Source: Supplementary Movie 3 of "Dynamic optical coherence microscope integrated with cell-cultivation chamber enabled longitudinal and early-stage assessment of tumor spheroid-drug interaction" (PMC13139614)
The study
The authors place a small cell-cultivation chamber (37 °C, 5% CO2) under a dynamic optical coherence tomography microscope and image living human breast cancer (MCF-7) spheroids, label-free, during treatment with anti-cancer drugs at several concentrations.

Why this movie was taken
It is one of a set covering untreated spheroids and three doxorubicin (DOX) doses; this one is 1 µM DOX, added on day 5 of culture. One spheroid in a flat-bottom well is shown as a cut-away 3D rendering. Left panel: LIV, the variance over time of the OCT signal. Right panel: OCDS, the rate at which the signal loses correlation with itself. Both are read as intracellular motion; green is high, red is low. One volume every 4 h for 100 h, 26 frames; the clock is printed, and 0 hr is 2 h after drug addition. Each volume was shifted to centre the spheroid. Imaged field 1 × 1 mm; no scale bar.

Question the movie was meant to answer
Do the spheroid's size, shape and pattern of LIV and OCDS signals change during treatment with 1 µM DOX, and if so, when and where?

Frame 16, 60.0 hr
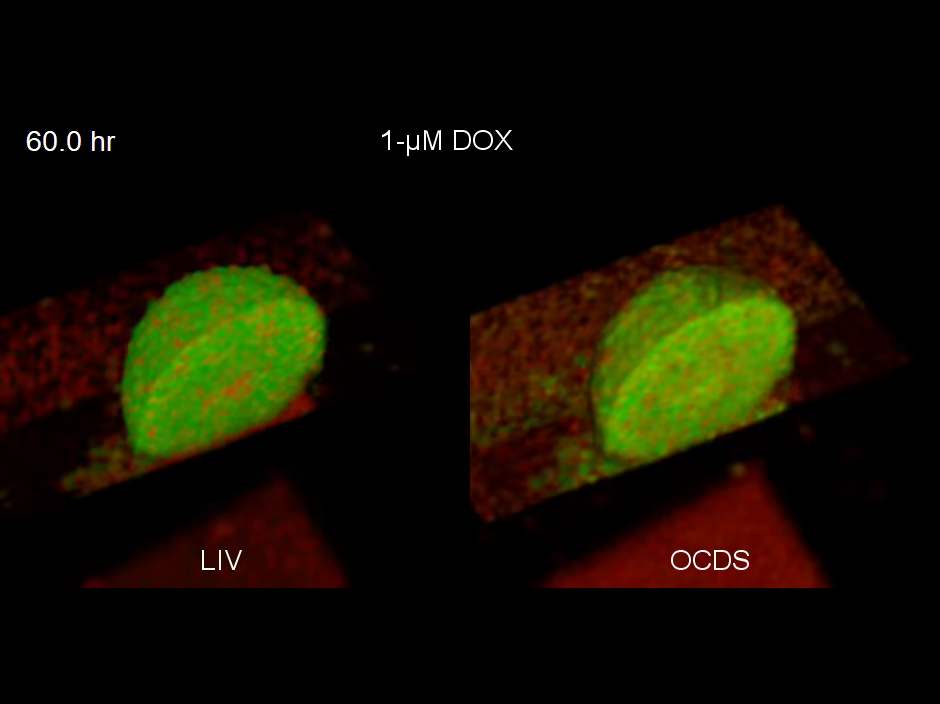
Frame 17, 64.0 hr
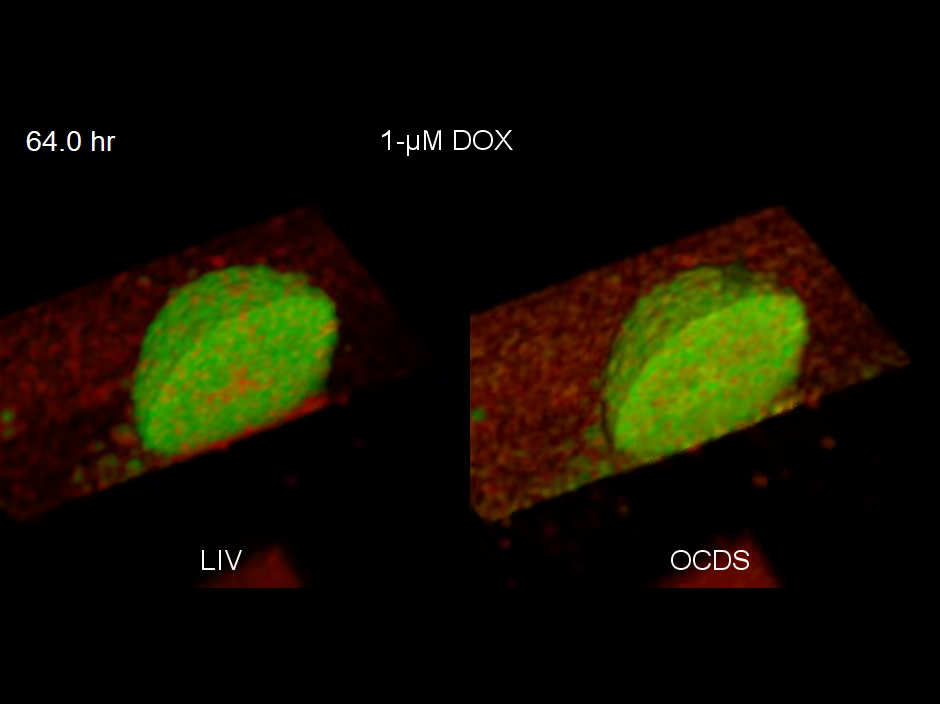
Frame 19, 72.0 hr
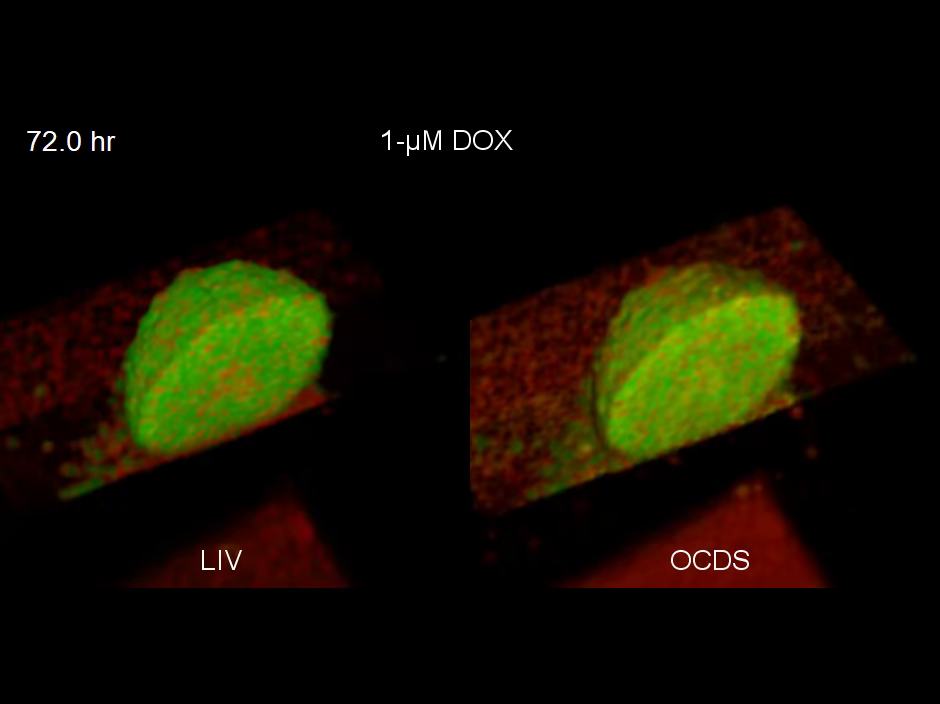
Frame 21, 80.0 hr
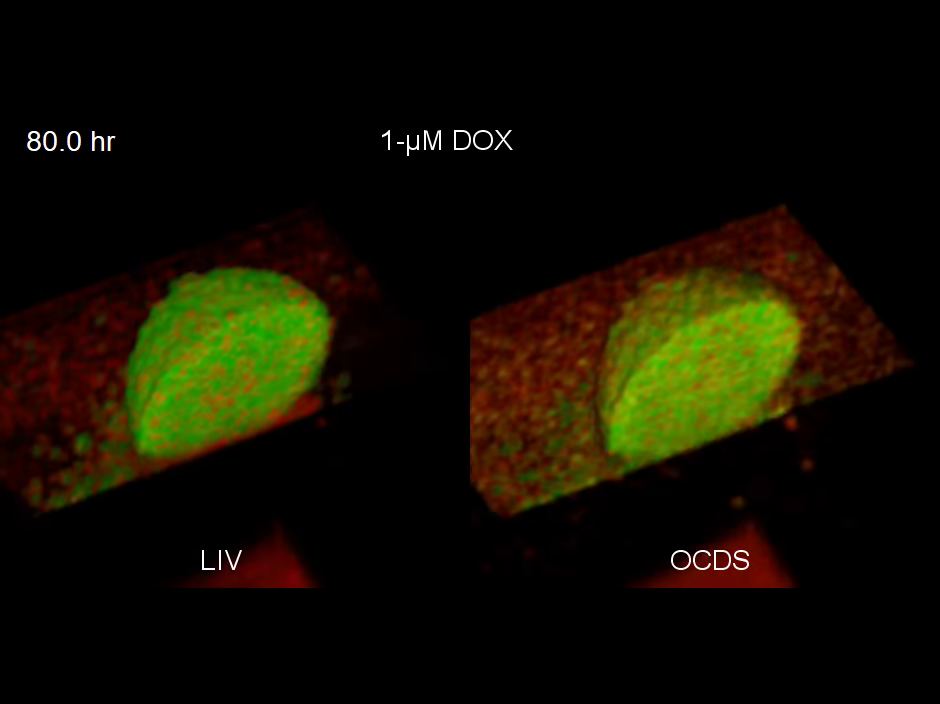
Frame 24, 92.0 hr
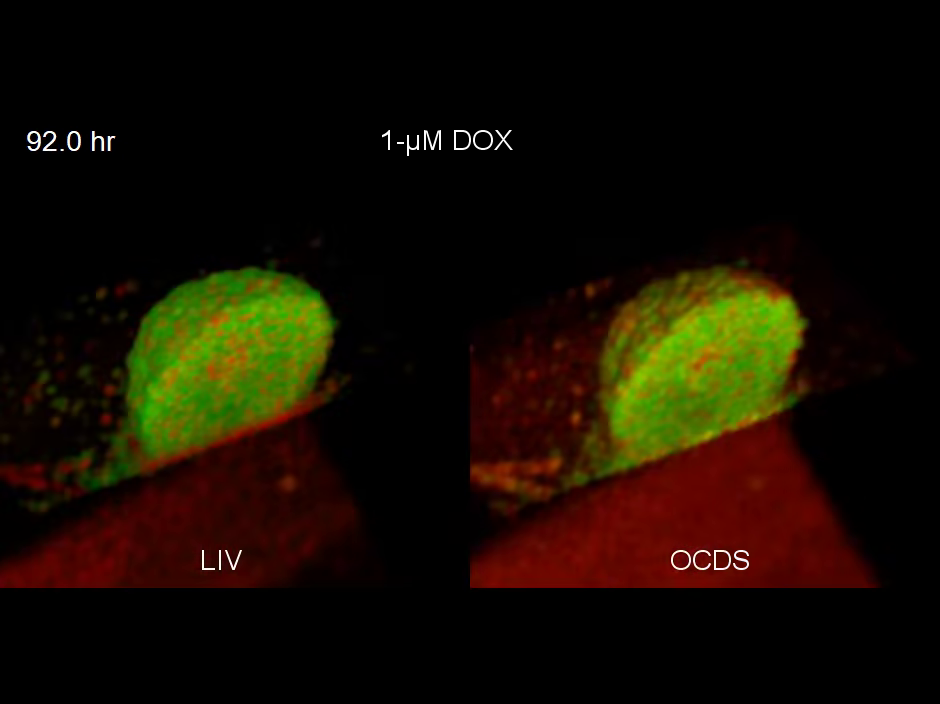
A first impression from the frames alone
LIV and OCDS separate in opposite directions at the surface and in the interior. Seen: the late surface keeps mostly high LIV while its OCDS falls. The interior gains many low-LIV spots, most clearly after 80 h, while its OCDS stays high. A single scale from active to dead cannot describe both regions. Inference: surface cells may make large but slow movements, such as blebbing, rounding or slow membrane change. Interior scatterers may make small but rapid movements, such as confined vesicles, stressed mitochondria or loosened debris. Noise can mimic the interior state, because weak scattering decorrelates quickly. The pair of measures might separate two drug-response states that either measure alone would merge.

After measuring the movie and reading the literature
Two motion signals split inside drug-treated tumour balls
In one breast-cancer spheroid given 1 µM doxorubicin, one motion signal (LIV) falls everywhere while the other (OCDS) falls only at the outer surface and holds steady inside; the surface does not keep its LIV, and the same group had already described most of this pattern.

Raw values, OCT intensity and stains are not available for this spheroid, so noise correction and cell state could not be tested; what follows rests on display colour in one 1 µM spheroid and four comparison movies.

The first reader saw two motion measures part company under 1 µM doxorubicin: a surface with high LIV but falling OCDS, and an interior with many low-LIV spots but steady OCDS. I measured hue in the outer surface and three zones of the cut face in every frame.

The interior half is there. Mid-face LIV hue falls from 0.736 to 0.604 while OCDS stays at 0.57-0.58. The surface half is half right. Surface OCDS holds until roughly 50 h, then drops to 0.465, but surface LIV falls too, from 0.771 to 0.634. LIV therefore falls in both places and OCDS separates them; the directions are not opposite. The surface probably looked 'still high' because the colour bar ends at 10 dB2 while mean LIV starts near 13.

Controls cut both ways. Untreated and 0.1 µM spheroids nearly keep their surface OCDS, so its loss follows the drug. But the untreated spheroid also loses mid-face LIV, to 0.632, and as much core LIV as the treated one. The interior split is not unique to 1 µM: 0.1 µM shows it weakly, and 10 µM shows it until about 40 h before both measures collapse. Paclitaxel lowers both together. Only 1 µM holds the split to 100 h (0 of 4 other movies), and Fig. 6 plots its whole-spheroid form as a mean of four.

Large slow motion outside and small fast motion inside is not supported. OCDS_l is a decorrelation slope between 0.2 and 1.2 s; motion slower or faster than that gives a low value, and the group has argued the fast case for dying centres. Noise is a poor mimic, since the weakly scattering medium shows low OCDS, but the brightness test was inconclusive. The simplest reading, untested here, is death or loosening of the outermost cells around a growth-arrested, living interior.

Most of it is in print. The source paper marks low LIV and low OCDS at the 1 µM periphery; its sections show the red OCDS rim around a green interior. The group's 2024 paper, same cells, drug and dose, reports low-LIV spots becoming dominant and thin low-OCDS rims absent from LIV, matching dead cells, and calls the two measures complementary, the first reader's main suggestion. What remains is the 4 h timing by region, worth at most a re-plot of LIV against OCDS by depth.

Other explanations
1) First reader's version (surface = large slow motion, interior = small fast motion), about 10%. Against: surface LIV is not preserved, and OCDS_l is a slope over 204.8-1228.8 ms, so a low value can mean very slow OR already decorrelated by fast motion; PMC10505213 argues the fast case for necrotic centres. For it: at 10 µM the surface does keep LIV hue.
2) Noise in weak scattering mimics interior low LIV with high OCDS, about 10%. Against: weakly scattering medium renders with LOW OCDS hue (0.11-0.27). The brightness test was inconclusive: low-LIV spots are 8 units brighter in the OCDS panel but LIV hue correlates positively (0.48) with brightness in its own panel; hue itself alters rendered brightness. The refuter 'low-LIV spots coincide with low OCT intensity' could not be run.
3) Colour-scale clipping at 10 dB2: explains why the surface looked 'still high' and spots seemed late, about 75% for that impression; does not explain the regional OCDS difference.
4) Partial-volume mixing at a rough edge: contributes, but the inner surface band also falls, and en face sections show a red OCDS rim at 80-100 h.
5) Untreated ageing: accounts for the core and part of the mid-face LIV fall, not for the surface OCDS fall.

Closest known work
PMC10858208 (opened) is nearest: same group, MCF-7, DOX 1 µM, days 1/3/6. Reports low-LIV spots increasing until dominant on day 6, thin low-OCDS_l regions at the periphery NOT observed in LIV on day 3, low-OCDS core gone on day 6, peripheral dead cells by fluorescence, and calls LIV and OCDS complementary (magnitude and speed). Differs: different spheroid per time point, no regional time course, and there mean OCDS at 1 µM fell significantly. Left as new: the 4 h timing by region.
PMC10505213 (opened): PTX and SN-38; LIV and OCDS disagree by region, are called complementary, OCDS matches live/dead stain better, low OCDS may be fast motion. Different drugs.
PMC13139614 (source, opened): the 4 h course at 1 µM.
Search only, not opened: PMC8606131, PMC7506185, PMC11223688.

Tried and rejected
Pixel-level LIV-OCDS coupling within a region: detrended correlations on the cut face were near shifted-null values (1 µM late 0.05 vs 0.00), so no claim about individual spots. Surface LIV kept at 1 µM: rejected. Uniqueness of the interior split to 1 µM: rejected on re-check (0.1 µM and early 10 µM share it). Core LIV loss as a drug effect: rejected (control loses as much). Brightness test for noise: inconclusive because the two panels disagree.

